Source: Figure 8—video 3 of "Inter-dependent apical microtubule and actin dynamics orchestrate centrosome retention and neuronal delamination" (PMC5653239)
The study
The authors film living slices of chick embryo spinal cord to study how newborn neurons detach from the apical (ventricular) surface of the neuroepithelium, and what actin, microtubules and the centrosome do meanwhile.

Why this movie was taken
It is a drug-treatment movie. Neural tubes were electroporated with three constructs: Neurog2 with a nuclear GFP, which promotes neuronal differentiation (nucleus, green); GFP-GPI (cell membrane, green); and PACT-TagRFP (centrosome, red). Transverse slices were cultured in medium with 20 µM ML-7, used to inhibit acto-myosin constriction, added at the start of imaging. Each frame is a maximum intensity projection of deconvolved wide-field images, taken every 10 min; the printed clock runs from 0 to 610 min. A wide view is on the left; the narrower right panel appears to be an enlargement of part of it, but the region is not marked in the frames supplied. No scale bar is visible and the apical side is not labelled.

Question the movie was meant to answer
With ML-7 present, what happens over time to the position of the centrosome, the shape of the cell near its apical end, and its attachment to the apical surface?

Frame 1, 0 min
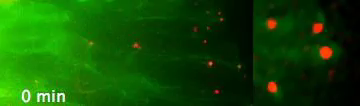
The spinal cord wall is a pseudostratified neuroepithelium: each progenitor stretches from the basal side to the ventricle, where cadherin junctions backed by an actomyosin cable hold its apical endfoot to its neighbours and the centrosome sits at the tip as the base of the primary cilium. Neurog2 pushes cells toward neuronal fate. Earlier work in this tissue showed that a newborn neuron, its cell body already basal, constricts its apical process by actomyosin, sheds the tip with its ciliary membrane, and withdraws with its centrosome. ML-7 inhibits myosin light chain kinase, so it should weaken that constriction; the test is whether cells can still narrow, release and pull the centrosome away.

At 0 min the drug has only just been added, so this is effectively the baseline. Most PACT-TagRFP centrosomes cluster near the dark margin, probably the ventricle, while GFP-GPI outlines faint, thin processes running toward it from the brighter, presumably basal, cell bodies. Two centrosomes lie much deeper, perhaps in cells that have already detached. In the enlargement, one centrosome near the margin is surrounded by dim membrane signal extending slightly beyond it, consistent with an intact endfoot. No constriction is evident, though the membrane signal is too weak to exclude it.

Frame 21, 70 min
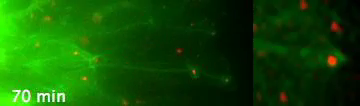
Over the first 70 min with ML-7, both labelled processes stay extended toward the presumed ventricle, each with a centrosome at its apical tip. The lower process is the better labelled: by 60 to 70 min, GFP-GPI traces it as a long, thin line from the basal side to the tip. The enlargement follows the fainter upper process, where membrane extends just beyond the centrosome, sometimes tapering to a point but never narrowing steadily behind it. No tip is seen to separate. Both tips move slightly basally, but neighbouring centrosomes and the tissue margin shift similarly, so this is probably tissue drift rather than withdrawal.

A second centrosome lies further back along the lower process and keeps a nearly constant distance from its tip, with a small membrane swelling around it at 70 min; overlapping cells could explain this in a projection. One deep centrosome shifts back and forth, and at 60 min it lies along the process, so depth alone does not show that its cell has detached.

The lack of release fits weakened actomyosin contraction, but the cells may simply not be ready to detach.

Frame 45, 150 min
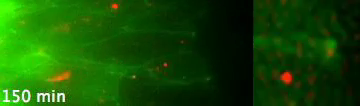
Both endfeet hold on while a separate centrosome begins a long basal journey along the lower process. The second PACT-TagRFP spot, which had kept a steady distance behind the lower tip, starts to fall back at about 90 to 100 min and by 150 min lies more than twice as far behind it. The tip keeps its own centrosome, so this is not the endfoot's only centrosome leaving. The spot probably belongs to an overlapping newborn neuron that is withdrawing, although movement inside the labelled process would look similar.

The lower and upper tips shift basally by nearly the same amount, so the tissue has drifted and neither cell has visibly withdrawn. In the enlarged upper process, GFP-GPI stays around or beside the centrosome as a rather blunt end, without a progressively narrowing neck or shed fragment. PACT-TagRFP dims there from about 100 to 150 min, which may be bleaching or focus.

The lower process thickens just below its tip at 100 to 120 min and thins again by 130, perhaps cytoplasm passing through or an overlapping cell. A deep centrosome moves apically between 90 and 130 min, and by 150 min a faint swollen outline forms around two PACT-TagRFP spots behind the surface.

Persistent attachment fits reduced myosin contractility, but a cell not yet due to detach would look the same.

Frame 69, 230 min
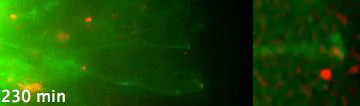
A cell rounds up at the ventricular surface from 160 to 180 min, overlapping the lower process. GFP-GPI outlines a swollen body on a thick basal stalk, with two PACT-TagRFP spots well apart inside it; the lower endfoot's tip centrosome is a third spot at its apical edge, so the rounded cell is probably a separate one. This resembles a progenitor in mitosis. By 190 to 210 min the body has elongated and thinned, with one spot left inside it and a second spot beside the lower tip. The inner spot then runs basally, and by 230 min slender processes reach the surface. Two daughters are possible, but cleavage is not resolved, so transient swelling is not excluded. If this was mitotic rounding, ML-7 has not abolished all cortical contractility, perhaps because ROCK also activates myosin.

The other, older centrosome along the lower process continues basally until about 200 min, reaching roughly four times its starting distance from the tip. If its cell is withdrawing, that step does not need full myosin light chain kinase activity once attachment is lost; whether it detached before the drug acted is unknown.

The enlarged upper endfoot broadens briefly at 190 min but stays blunt, with no shed tip. A brighter centrosome moves apically beside it by 190 to 210 min, then separates from it slightly by 230 min, while a fainter one remains in the tip. The brighter one may belong to another cell, so this is not evidence of withdrawal.

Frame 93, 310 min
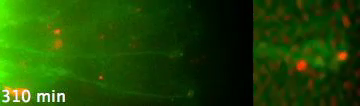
One PACT-TagRFP centrosome takes up a subapical position while the endfoot holds on. In the enlarged process, the brighter centrosome reaches the tip by 250 min, lies clearly basal to it by 270 min, holds that distance to 290 min, then comes closer at 300 and moves back again at 310 min. It lines up with the GFP-GPI process at 280 to 290 min, so it more likely belongs to this cell than I allowed, though it lies to one side at 270 and 300 to 310 min and projection overlap remains possible. The other centrosome stays at the tip, which argues against simple withdrawal of the cell's only centrosome.

By 310 min the membrane between the two spots has become broad and faintly rounded, with no narrowing neck or shed fragment. This could be centrosome separation with early mitotic rounding, or a process that widens because ML-7 weakens its actomyosin; one frame cannot decide.

The lower process also remains attached. A deeper centrosome moves apically along or over it until 250 min, then returns about two thirds of the way, probably by microtubule-based transport or nuclear movement.

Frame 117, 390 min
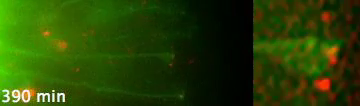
The apical end of the upper, enlarged cell widens instead of constricting, and no detachment is visible. GFP-GPI outlines a rounded swelling just behind the tip by 370 min and a broad, funnel-like end by 390 min, about one and a half times as wide as at 220 to 290 min, with PACT-TagRFP still at its apical edge. No narrowing neck or shed tip appears. The swelling is much smaller than the rounded cell seen earlier and has no two well-separated centrosomes inside it, so an expanded endfoot now seems likelier than mitotic rounding. With myosin light chain kinase inhibited, apical tension probably falls and the endfoot spreads, though arriving cytoplasm could also swell it.

The subapical centrosome stays behind the tip until 330 min and cannot be told apart at 340. The bright centrosome beside the tip from 350 min lies outside the membrane outline by 370 to 390 min, so it probably belongs to a neighbour. Its continuity with the subapical spot is uncertain, which weakens my suggestion that both belonged to this cell. The tip signal looks double at 390 min, perhaps paired centrosomes or overlap.

The lower process also keeps its tip centrosome. Both tips shift basally by similar amounts, but one centrosome lying closer to the margin scarcely moves, so simple tissue drift explains this only in part.

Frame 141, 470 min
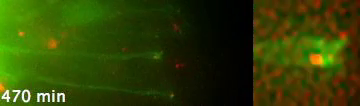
The centrosome of the upper cell moves basally inside its swollen endfoot, without the endfoot first constricting. PACT-TagRFP sits near the apical edge until about 410 min. From 420 min GFP-GPI membrane extends well beyond it; the distance between centrosome and apical end more than doubles by 440 min and then holds, and by 470 min the centrosome lies at the basal side of the brightest membrane. This change is within the cell, so tissue drift cannot account for it. The endfoot becomes irregular, with an oblique apical extension, but no neck narrows and no tip is shed.

This suggests that centrosome repositioning can be uncoupled from apical constriction when myosin light chain kinase is inhibited; microtubule forces could probably move it. Rotation of the endfoot or a change in depth could contribute. A smaller spot sits at the end of the apical extension from 430 to 470 min. It may be a neighbour's centrosome at a remaining contact, or a second centrosome of this cell.

The bright spot beside the endfoot moves away independently by 410 min, supporting its assignment to another cell. Both tips again shift basally, the upper one only slightly more, so detachment is not shown.

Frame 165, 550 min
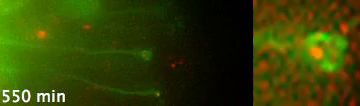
The upper cell's endfoot inflates into a closed bulb on a thin process, with its centrosome still inside. GFP-GPI outlines an irregular swelling that rounds up from 490 min and is ring-like by 530 to 550 min, probably membrane around cytoplasm or a vacuole. The narrow stretch behind it is the process itself: its membrane is faint at 540 min, next to a small basal swelling, but continuous again at 550, so it does not tighten progressively or cut off the bulb. PACT-TagRFP shifts to the middle of the bulb, then toward its edge, and lies basally again at 550 min. The centrosome is therefore repositioning within the bulb, not withdrawing along the process, with rotation possible. A smaller PACT-TagRFP spot appears repeatedly near the bulb's apical shoulder and shifts with it, perhaps marking a remaining contact.

Abscission still looks blocked, as expected if myosin cannot close a neck. Attachment is less certain. Both tips and a deep centrosome move basally by similar amounts while centrosomes near the margin barely move, so uniform drift is doubtful: local tissue deformation or unanchored tips could explain it. The lower endfoot stays narrow with its centrosome at the tip, so swelling is not universal under ML-7.

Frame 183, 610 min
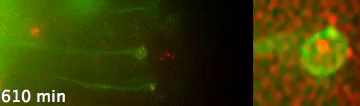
By 610 min, the upper cell still carries a swollen, unconstricted endfoot on its apical process, with its centrosome retained inside. The bulb remains deformable: GFP-GPI shows it drawn out apically with an oblique corner at 560 to 570 min, elongated at 590 min, then nearly spherical by 600 to 610 min, when it is about twice as wide as the endfoot was before it swelled. PACT-TagRFP travels from the basal side of the bulb at 560 to 570 min to its middle by 580, sits just apical of the middle at 590, and stays near the middle to 610, so the earlier basal move was not committed withdrawal. Microtubule forces, cytoplasmic flow or rotation could move it.

A thin membrane projection at 600 min, with a PACT-TagRFP spot near its end, shortens to a bright knob by 610 min, possibly a residual attachment, a protrusion or a small bleb; no separated fragment is seen. Centrosomes near the margin now shift basally with both tips, which favours tissue movement over cell withdrawal.

The lower endfoot also stays small, with its centrosome at the tip. With ML-7, neither cell visibly completes constriction or abscission, consistent with a need for actomyosin, although persistent junctional attachment remains unproven.

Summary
In the spinal cord neuroepithelium, a newborn neuron normally constricts its apical process with actomyosin, sheds the tip and withdraws with its centrosome. ML-7 should weaken the constriction by inhibiting myosin light chain kinase. From 0 to 150 min, GFP-GPI shows an upper and a lower labelled process extended toward the presumed ventricle, each with a PACT-TagRFP centrosome at its tip. A further centrosome, first just behind the lower tip, travels steadily basally from about 90 to 200 min, probably in an overlapping cell. At 160 to 180 min, a cell that overlaps the lower process rounds up near the surface with two centrosome spots inside, possibly for mitosis, then thins by 230 min.

The upper cell's apical end broadens from about 310 min, is funnel-like by 390 min and reaches about twice its earlier width. Its centrosome lies near the apical edge until about 410 min, then on the basal side of the brightest membrane by 470 min. By 530 to 550 min the endfoot is a ring-like bulb, and it is nearly spherical at 610 min. The centrosome shifts back and forth inside it. The lower endfoot stays small, with its centrosome at the tip. Neither cell visibly sheds a tip.

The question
The movie answers partly. In the upper cell, the apical end swells instead of narrowing (310, 390, 470 and 610 min). Its centrosome leaves the apical edge from about 420 min but stays inside the endfoot, first moving basally and later returning to the middle (470, 550, 590 and 610 min). Centrosome repositioning therefore does not require visible prior constriction here. No tip is seen to separate, so abscission appears not to occur. In companion movies of the same study, an untreated cell narrows behind its tip and its centrosome passes the neck within about 70 min, and a cell in water vehicle sheds its tip at about 310 to 340 min and withdraws, so 610 min without shedding fits a block by ML-7. Each companion shows a single cell, however, and only one of the two cells followed here swells clearly. Attachment is unresolved: both tips move basally, at times more than the centrosomes nearest the margin, and no junction or surface marker is present.

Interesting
1. The upper endfoot inflates into a nearly spherical bulb, while the lower one stays small. Low cortical tension could let cytoplasmic pressure expand it, or a vacuole could form; differentiation stage or damage may explain the difference. I am confident of the shape, not the cause. Cytoplasmic and F-actin reporters, stage markers and ML-7 washout would test this.

2. The centrosome moves basally and then back toward the middle inside the bulb (420 to 610 min). It may have lost firm anchorage to the apical membrane, leaving it to microtubule forces or flow; bulb rotation is an alternative. I am moderately sure that it moves relative to the membrane. Three-dimensional imaging with cilium and microtubule markers, plus low-dose nocodazole, would help.

3. A cell apparently rounds near the surface at 160 to 180 min despite ML-7. ROCK could keep enough myosin active for mitotic rounding. Confidence is low to moderate: two centrosome spots lie inside it, but neither cleavage nor daughters are resolved. Histone and phospho-myosin labelling, with and without a ROCK inhibitor, would test this.

4. One centrosome travels far basally along the lower process from about 90 to 200 min while the endfoot keeps its own. A neuron that detached before ML-7 acted may be withdrawing. I am confident of the movement, not of which cell owns the centrosome; sparse labelling would settle it.

